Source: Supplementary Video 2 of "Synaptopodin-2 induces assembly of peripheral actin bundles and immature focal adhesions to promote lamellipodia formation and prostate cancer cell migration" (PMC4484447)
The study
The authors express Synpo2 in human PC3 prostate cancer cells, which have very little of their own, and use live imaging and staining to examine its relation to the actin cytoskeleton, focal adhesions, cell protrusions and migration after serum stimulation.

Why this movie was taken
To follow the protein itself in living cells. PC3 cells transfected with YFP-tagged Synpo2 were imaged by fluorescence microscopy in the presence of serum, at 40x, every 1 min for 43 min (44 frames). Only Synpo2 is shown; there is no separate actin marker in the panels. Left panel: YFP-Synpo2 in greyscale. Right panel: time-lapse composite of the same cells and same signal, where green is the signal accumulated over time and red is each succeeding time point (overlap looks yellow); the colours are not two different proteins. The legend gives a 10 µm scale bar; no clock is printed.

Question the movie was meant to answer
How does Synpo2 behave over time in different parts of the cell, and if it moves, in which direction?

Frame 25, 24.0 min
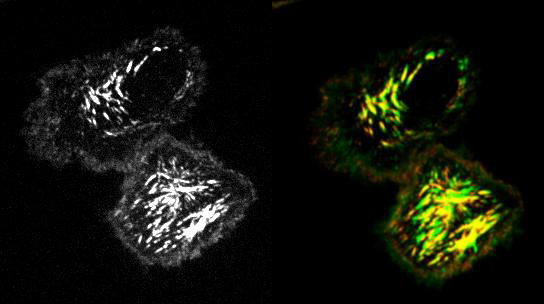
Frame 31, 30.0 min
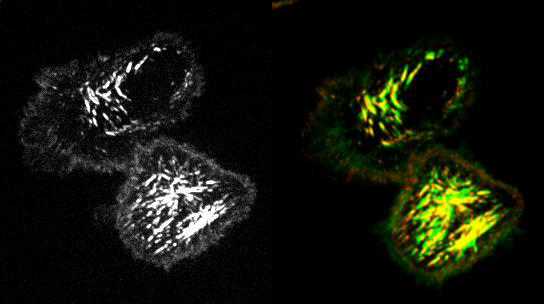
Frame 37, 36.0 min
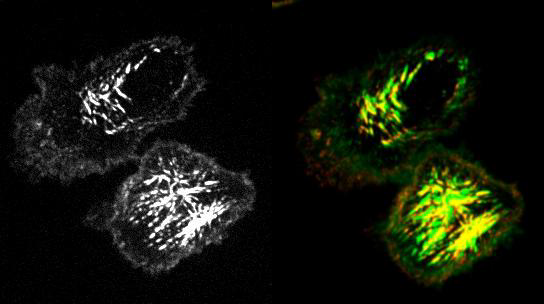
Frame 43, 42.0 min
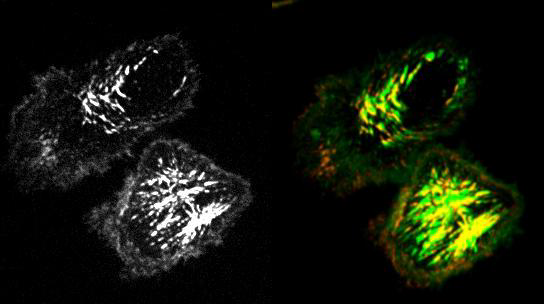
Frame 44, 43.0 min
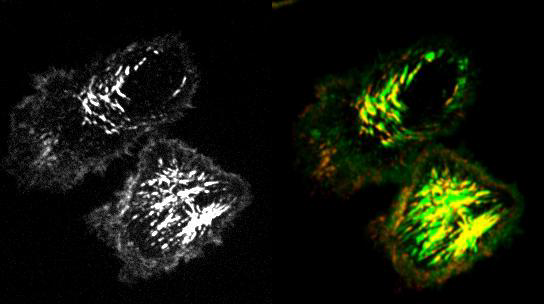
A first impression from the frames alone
A Synpo2-poor outgrowth is followed by a Synpo2 arc at its base, and the arc holds still while the edge advances. Seen: a very faint rounded outgrowth appears beyond the flank from about 28 min, when almost no bundled Synpo2 lies there. It broadens into an irregular sheet by 41-43 min. At 37-39 min a continuous Synpo2 strand sharpens along the old flank, at the base of the outgrowth, and barely moves toward the centre while rods just inside it creep inward. Known: transverse arcs usually flow inward, and blebs can convert to lamellipodia with a cortical actin remnant at the base. Inference: Synpo2 may mark the old cortex or a new lamella boundary that anchors a bleb-to-sheet conversion. That would be a second behaviour, distinct from centripetal flow. The outgrowth also reuses the site of the 3-12 min protrusion, which hints at local memory.

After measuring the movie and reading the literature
Re-protruding cell edge; its Synpo2 rim still creeps
In one flank of one prostate cancer cell, a faint new membrane sheet grows where the cell had protruded half an hour earlier, and the Synpo2 line at its base is the cell's existing rim brightening and creeping slowly inward, by the most direct measure no slower than the nearby Synpo2 rods.

What cannot be tested comes first: there is no actin, membrane, myosin or adhesion marker and no z-stack, so the nature of the outgrowth and the cause of the rim change remain inference. Everything concerns one flank of one of two cells.

The outgrowth is real. From about 28 min a faint patch appears beyond the gap-facing flank; its intensity climbs from 5 to 44 while nearby background stays at 1-4, and its area grows from about 115 to 717-854 pixels. It lies where a pointed protrusion stood in frames 4-13. The line at its base brightens about 1.6-fold, from 82-85 to 131.

The line is not new: a rim is present on this flank in frames 5-15 and 25-36. It also does not clearly hold still. Patch matching shows it moving inward on 10 of 11 sampling lines in frames 37-44, at least as fast as the rods on 9 of 11, and synthetic shifts were recovered correctly. In the quieter frames 39-43 arc and rods are equal within error. Not every measurement agrees: a ridge tracker gives equal slow speeds and an arc interval reaching zero in frames 39-43, coarse tracks put rods at 0.42 against 0.13-0.23 for the arc, and earlier in the movie the rim is close to still. I therefore claim slow creep comparable to the rods, not a second behaviour. The outgrowth's tip and area are flat after frame 37, so the edge was not advancing while the arc sharpened.

Between frames 35 and 36 both cells change by about three minutes' worth, in 3 of 3 regions outside the flank. Missing time points are likely; a focus change is possible. The published kymograph of this flank has a step at the matching height.

The simplest biology is a cycle of retraction and re-protrusion. The authors state that peripheral Synpo2 oscillates in such waves in this movie; fixed cells show broad Synpo2-poor lamellipodia; and movie 3 shows a Synpo2-poorer outer band, weakening late. Protrusion from a lamella base is established. A bleb remnant fits less well because growth is slow and persistent. 'Memory' rests on two episodes at one corner.

What is left as new is a one-flank hint that Synpo2 brightens at the rim as a sheet forms. The lower-right rim brightened too, and the rim stayed bright while the first protrusion withdrew. Interest is low; the suspected gap, which would inflate flow speeds read across it, is the more useful warning.

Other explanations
(a) Bleb-to-sheet conversion with a cortical remnant, about 8%. For: rounded and dim with a line at its base; the source describes blebbing-to-sheet interconversion and marks blebs in mock cells in Fig. 1A. Against: growth over many minutes with no retraction, whereas blebs usually turn over in a couple of minutes (general knowledge, not tool-checked); the rim predates the outgrowth. Not directly testable here.
(b) Ruffle, fold or focal change, about 10%. For: a discontinuity at frame 35-36 with a slight loss of small-scale contrast; no z-stack. Against: the outgrowth starts before it.
(c) Unseen neighbouring cell, about 4%. For: dimness, dark strip. Against: it carries YFP-channel signal that rises and becomes continuous with the flank.
(d) Other or mixed, about 3%.
Separate claims: slow anchored rim is not excluded (some trackers near zero) but the direct test is against it. Local memory rests on two episodes at one corner of one cell and cannot be tested.

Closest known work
Nearest opened: PMC4484447 (source): same cells, same flank in Fig. 3C, edge oscillation stated. Left over: the rim brightening when a sheet grows past it, and the suspected gap.
PMC2535565 (opened): 'protrusion of the lamellipodium from the new base' as part of a cycle with adhesions and lamellum advance. Same geometry; differs in measuring actin and adhesions, not Synpo2, and in much faster flow.
PMC3718327 (opened): review of dorsal fibres and transverse arcs; same class of structure, no Synpo2 in the passages read.
PMC3989058 (opened): review of blebs and lamellipodia; no matching remnant in the passages read.
PMC3914813 and PMC8553091 (abstract only): transient lamellipodia; arc-generating model.
A study on actin arcs in leading-edge advance was searched by title and not found; a lead only.

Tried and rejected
- Stationary arc: against, by patch matching with synthetic controls and line-by-line repeat at three patch sizes. Not unanimous: the ridge tracker has an interval including zero in frames 39-43, and the coarse tracks put the arc at 0.13-0.23 and flank rods at 0.42. The safe statement is slow inward creep comparable to the rods; 'faster than the rods' is not claimed.
- Earlier version of this report left out the a check rod speed, the slow strip at 8-13 px depth and the near-still rim in frames 5-35; now included.
- Radial threshold rim tracking jumps between structures and was used only for the tip.
- Drift: rejected, under 1 px. Brightness as cause of the 35-36 step: rejected by normalised correlation. Focus: not rejected.
- Ring in the upper cell at 33-36 min: not pursued.

